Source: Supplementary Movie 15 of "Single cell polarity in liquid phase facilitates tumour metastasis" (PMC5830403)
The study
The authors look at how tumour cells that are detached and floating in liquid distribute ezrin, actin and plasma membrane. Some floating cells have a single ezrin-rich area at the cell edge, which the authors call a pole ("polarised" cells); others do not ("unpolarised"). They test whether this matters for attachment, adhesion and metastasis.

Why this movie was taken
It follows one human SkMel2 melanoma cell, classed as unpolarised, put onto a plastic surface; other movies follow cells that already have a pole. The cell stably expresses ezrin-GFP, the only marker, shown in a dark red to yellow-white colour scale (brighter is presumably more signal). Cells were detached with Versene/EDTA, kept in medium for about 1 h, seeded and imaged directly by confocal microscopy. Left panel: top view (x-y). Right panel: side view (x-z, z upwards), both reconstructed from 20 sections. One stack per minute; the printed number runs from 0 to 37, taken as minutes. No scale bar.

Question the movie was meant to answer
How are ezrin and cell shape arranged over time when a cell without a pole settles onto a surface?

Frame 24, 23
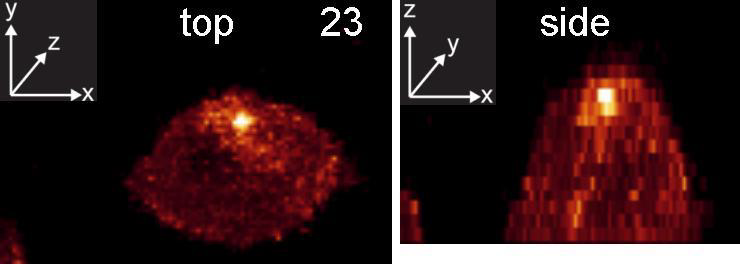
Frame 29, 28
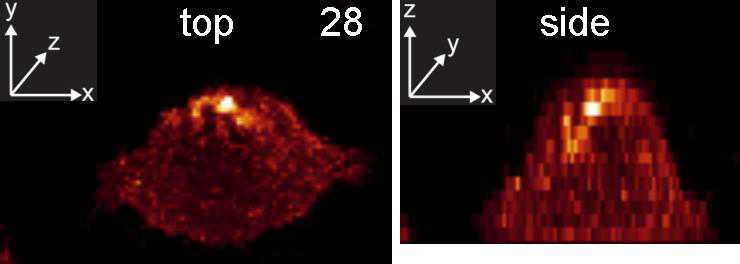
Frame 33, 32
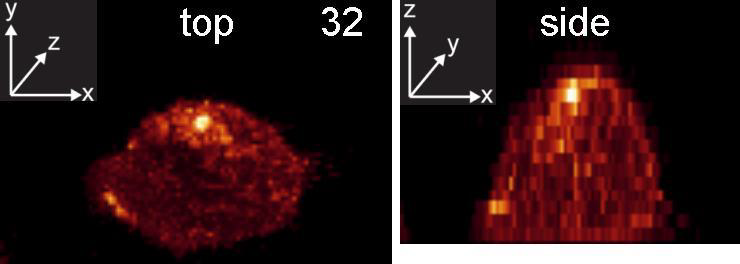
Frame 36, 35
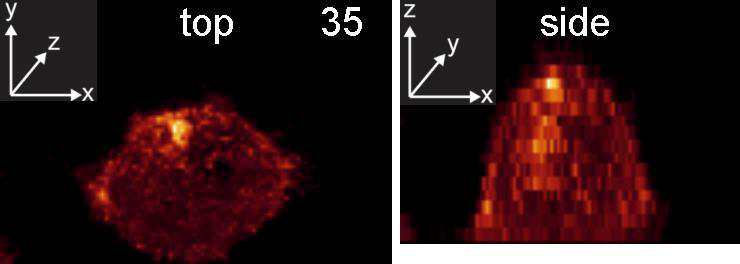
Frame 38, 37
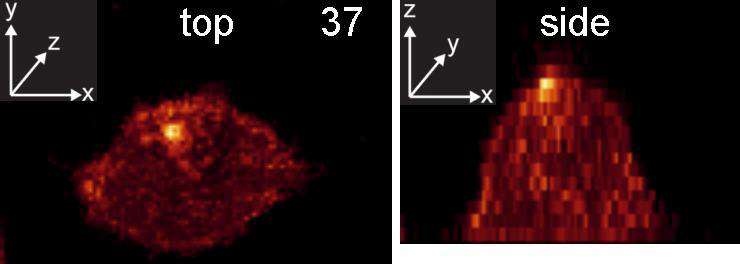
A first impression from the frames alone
Ezrin streak, straightened edge and compaction come before the one-minute withdrawal of one extension. Seen: at minute 30 ezrin stretches as a streak over the shoulder facing one extension. By minute 31 it is drawn into a compact focus about two sections higher, while the outline between the upper body and that tip becomes straighter. By minute 32 that tip has withdrawn. The cell also becomes taller by about one to two sections at minute 33, partly relaxing by 34, with the focus at the apex. Inference: the cortex between domain and tip may have been under rising tension, with the streak and compaction reporting cortical contraction before detachment; the height rise would then be recoil. It differs from a simple random loss of adhesion because changes on the facing shoulder come first. The order rests on one event sampled once a minute.

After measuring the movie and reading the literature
Ezrin streak before one edge snaps back
In one settling melanoma cell a band of the cortex protein ezrin stretched towards one extension and shrank to a spot a minute before that extension pulled in, but most similar streak-and-shrink episodes in this and other movies were followed by no such withdrawal, so it cannot be called a forewarning.

First, what failed or could not be tested. The claim that the ezrin change signals contraction before detachment needs myosin, adhesion and tension readouts and faster sampling; none exist here. Its testable part, that such changes tend to precede retraction, is not supported by the counts.

The event is real. A melanoma cell that landed without a pole is, by minute 28, stretched between two extensions. Between minutes 31 and 32 the right tip moves 45 px and the left one 4. Before that, at minute 30, the bright ezrin domain is the longest of the movie and points to the right tip; at minute 31 it has shortened and its peak lies two sections higher. Other parts are weaker. The outline straightens on all four flanks, most in the same minute as the compaction. The height rises by one to two sections, but does not clearly relax at minute 34.

How often does a streak that shrinks precede a large withdrawal? In 2 of 19 compaction steps across four cells: 1 of 8 here, 0 of 5, 0 of 1 and 1 of 5 in Movies 13, 14 and 16. Matching direction, signal towards a tip fell clearly ten times in this movie and that tip withdrew once (counted). Across four cells, 0 of 56 large local falls preceded a same-sector retreat. Going the other way: the single hit pairs the largest fall with the largest retraction, and the sector test gives a weak positive correlation in this movie (0.124, null limit 0.089), not in the others. That test is also blunt, since it scores the reader's own event as a modest fall. Movies 13 and 14 have no large retraction, so they show only that compaction can occur without one.

The best reading is coincidence between a restless pole and failure of one attachment; tightening of the whole cell and contraction along the streak remain possible for this event. Cause is untested. A new ezrin patch at the remaining left tip from minute 32 is seen; why it forms is unknown.

The passages and figures I opened in the source paper (Figs 2, 5, 8) do not report this event. Fig. 2f shows ezrin gathering from a retracting protrusion during detachment. The nearest paper, PMC11378911, follows ERM activation through retractions in endothelial cells with delayed myosin. What is left as new is one described event in one cell.

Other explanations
A. Contraction along the streak pulls the tip off (first reader), about 17%. For: order, direction, size of this one event, weak positive correlation in the main movie, phospho-MLC at poles of suspended SkMel2 cells. Against: 1 of 10 direction-matched falls, 2 of 19 compactions, straightening elsewhere too; no myosin or tension readout.
B. Whole-cell tightening between two tips straightens the outline, shifts the pole and ends in failure of one tip, about 17%. For: concavity falls on all four flanks from minute 28 to 31, largest steps at 30-31. Against: similar straightness on the upper right earlier without release; no mechanical test.
C. The tip was already detaching within the unsampled minute and ezrin followed, about 5%. For: 1-min sampling; in Movie 5 and Fig. 2f the cell is largely rounded before the pole is marked. Against: tip position at minute 31 within jitter.
D. Imaging artefact, about 1% for the retraction: left tip fixed, intensity steady. Refocus could contribute to the one-section height changes.

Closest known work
PMC11378911 (opened by passages), nearest: in endothelial cells Rho rises before retraction onset and rapidly activates ERMs, seen with a live ezrin reporter over 19 events, with myosin 2 delayed. Same: ezrin/ERM change tied in time to retraction of an extension on a scale of minutes. Differs: edge-local activation in spread endothelial cells, not a pole streak collapsing to a spot in a settling melanoma cell. Left as new: one described event, without a demonstrated link.
PMC8942371 (opened by passages): RhoA-GTP precedes retractions in fibrosarcoma cells, with traction force; no ezrin in what I read.
PMC5830403 (source, opened): ezrin accumulates from a retracting protrusion on detachment.
PMC4592969 and PMC3808352 (not opened, abstract openings only): ezrin and membrane tension in epithelium; RhoA and myosin in neutrophil uropod retraction.

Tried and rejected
Not possible here: myosin, adhesion or tension readout; ablation; 2-5 s sampling. Drift: left tip nearly fixed; the clipped neighbour was no use as a reference. Repeated frames or intensity jumps: none. Thresholds: tips and concavity at three, domain length at three. Stricter compaction cut (fall of at least 0.15 diameters), read from a check: main 1 of 3, Movie 13 0 of 1. Stage-matched, minutes 22-31: 1 of 3 compactions. Reverse direction: of five retreats of at least 0.2 diameters listed (main one, Movie 16 four), two followed a compaction within two frames. Positive controls: the retreat measure finds the minute-32 event as the largest in the movie; the sector test finds the retreat but only a modest ezrin fall there. Limits: cut-offs were my choice and set after seeing the data; events within a cell are not independent; Movie 16 is low resolution; Movie 14's rolling phase was excluded. Corrected from my first draft: late peak heights, relaxation at minute 34, earlier upper-right concavity range, and straightening on all four flanks.

